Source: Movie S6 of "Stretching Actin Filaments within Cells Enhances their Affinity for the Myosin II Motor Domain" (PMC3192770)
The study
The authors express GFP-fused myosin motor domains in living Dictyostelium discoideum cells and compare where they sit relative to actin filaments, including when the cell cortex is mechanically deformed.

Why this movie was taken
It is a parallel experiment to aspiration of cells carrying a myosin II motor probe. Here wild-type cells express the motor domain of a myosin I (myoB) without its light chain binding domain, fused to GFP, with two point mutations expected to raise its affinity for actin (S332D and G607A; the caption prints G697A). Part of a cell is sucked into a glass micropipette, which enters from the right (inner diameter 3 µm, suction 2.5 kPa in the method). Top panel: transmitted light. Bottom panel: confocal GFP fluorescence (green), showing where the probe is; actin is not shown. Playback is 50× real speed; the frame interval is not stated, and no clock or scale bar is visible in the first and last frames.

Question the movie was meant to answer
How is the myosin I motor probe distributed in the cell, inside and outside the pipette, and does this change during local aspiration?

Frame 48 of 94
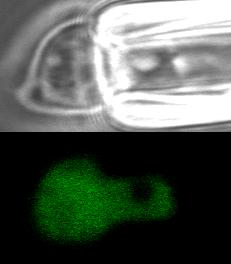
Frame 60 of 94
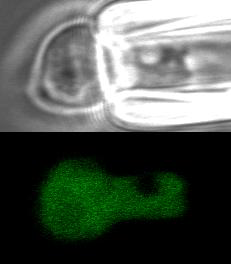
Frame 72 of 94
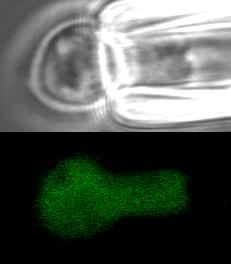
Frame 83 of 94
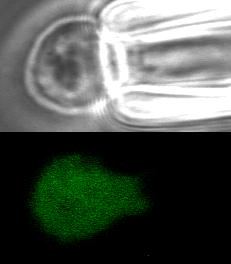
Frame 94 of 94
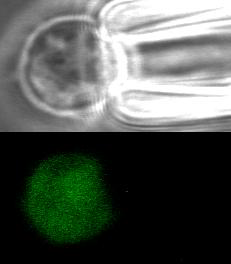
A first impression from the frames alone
Retraction starts at the centre of the tip, which turns concave while two probe-filled horns stay along the glass. The frames show a blunt tip that has nearly stalled by frame 72. By frame 75 its centre has pulled back and two horns remain at the walls. A passive fall in suction, with drag at the walls, could make this shape. An internal contraction pulling on the centre of the tip cortex could make it too. The first pull is large, then slower and uneven, and the pipette does not visibly move. The myosin I motor probe shows no cap at the concave edge, so if the cortex contracts, this motor does not report it. In other aspirated Dictyostelium cells retraction is attributed to actin and myosin II; that cause is inferred here.

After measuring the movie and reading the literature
Sucked-in cell tip dimples inward while retreating
In one amoeba that withdrew its sucked-in lobe from a glass tube, the end went from slightly domed to slightly hollow because its middle moved faster than its edges, but the movie cannot say whether the cell pulled or the suction weakened.

What cannot be tested comes first: there is no pressure record, no actin or myosin II channel and no second cell of this kind, so the cause of the retreat is open. The hollow tip is seen in one of the two aspirated cells available.

An amoeba carrying a fluorescent myosin I motor probe is partly sucked into a glass tube. The lobe advances, nearly stalls by frames 64-72, then withdraws.

The change of shape is real in this cell. Until frame 72 the end is slightly domed. At 73 it is flat, and in 74-80 it is hollow, by about 6 pixels at most; resampling the image rows keeps these values above zero, and no longer does so from 81. A fixed threshold gives a shallower hollow with the same sign. Transmitted light shows a rounded bay at the same place. The pipette is steady during the retreat, though it shifted slightly about ten frames earlier.

The first reader's account needs correcting. In the first jump the upper edge moves 6.9 pixels and the centre 8.0, so the retreat is not started by the centre alone; only the lower edge clearly lags, with 3.3. A second jump after a one-frame pause makes the hollow. The 'horns' move too, covering about 70-90% of the centre's distance.

The probe does not gather at the hollow edge (ratio 0.97-1.03), where the same measure finds the myosin II probe at 1.2-1.8 in movie S5. The paper already states that this probe stays mostly cytoplasmic, so its absence says little about contraction.

Movie S5 counts against a general rule: its tip withdraws domed, with a bright cap, and speeds up smoothly, whereas this one jumps twice.

Two causes remain. The cell may pull itself back, as the authors argue for aspirated cells, with glass contact slowing the rim. The centre's path fits a steady retreat at least as well as a decaying recoil, which speaks against one sudden pressure loss but not against suction falling gradually or in steps. A leak or falling suction would explain an inward curve most simply. I put cell-driven withdrawal at 50% and suction loss at 37%.

Retreat from a pipette is known and is in the source paper. What is left is a brief, shallow hollow in one cell, undescribed in the text and figures I opened; key earlier aspiration papers were out of reach.

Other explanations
1. Suction weakened or leaked past the lobe, with passive recoil and wall drag (about 37%). For: the simplest way to get an inward-curved end; two jumps with a pause could be two pressure steps; suction was set with a syringe and water column, with no log; a slight pipette shift came just before. Against: no single-recoil decay; no wall jolt. Bore brightness is flat (162.6 to 161.0 at 72-73) but would not reveal pressure.
2. Optical-section effect: the single confocal plane cuts an obliquely withdrawing tip (about 10%). For: one plane, soft edge, out-of-plane shape unknown. Against: transmitted light shows a bay too, and it appears within 2-3 frames.
3. Drift, spliced frames or threshold artefact (about 3%). Against: wall registration, no frame-difference spike like those at frames 5 or 26, several edge definitions agree.
4. A dent left by a vesicle: unlikely, since the dark vesicle had faded by about frame 68 and lay behind the tip near the top wall.

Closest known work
PMC3192770 (opened, source), the nearest: aspirated Dictyostelium escape, attributed to local cortical contraction. Same event class; what is left is only the transient hollow shape and lagging rim in one cell.
PMC4632591 (opened, passages): model of bleb retraction in which a reformed cortex draws the membrane back; blebs, not suction; no hollow tip in the passages returned.
PMC9037949 (opened, passages): Dictyostelium cortex rupture; aspiration mentioned only as a way to cause blebs.
PMC8964576 (opened, passages): micropipette review; nothing on hollow retracting tips returned.
PMC2932608 and PMC4407260: tried, not in the open collection. The earlier aspiration papers cited as refs 28, 46, 47 were not found in ten searches, so a prior picture of a hollow retracting tip may exist there.

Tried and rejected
Pipette drift, splices and threshold choice were tested and do not explain the shape. Kinetic fit: no support for a single decaying recoil, but it cannot exclude a gradual or stepped pressure fall. My first edge/cytoplasm measure was discarded because it sampled the blurred rim and missed the obvious S5 cap; aligned profiles found it. Bore brightness is uninformative about pressure. Transmitted-light gradient tracking failed at the centre from frame 76, so only the picture is used; the transmitted bay is not independently measured. The S5 actin channel gives one isolated hollow value (+0.7 px, frame 36), not seen in the green channel (-1.1), treated as noise. S6 frame interval is not stated, so no absolute speeds.

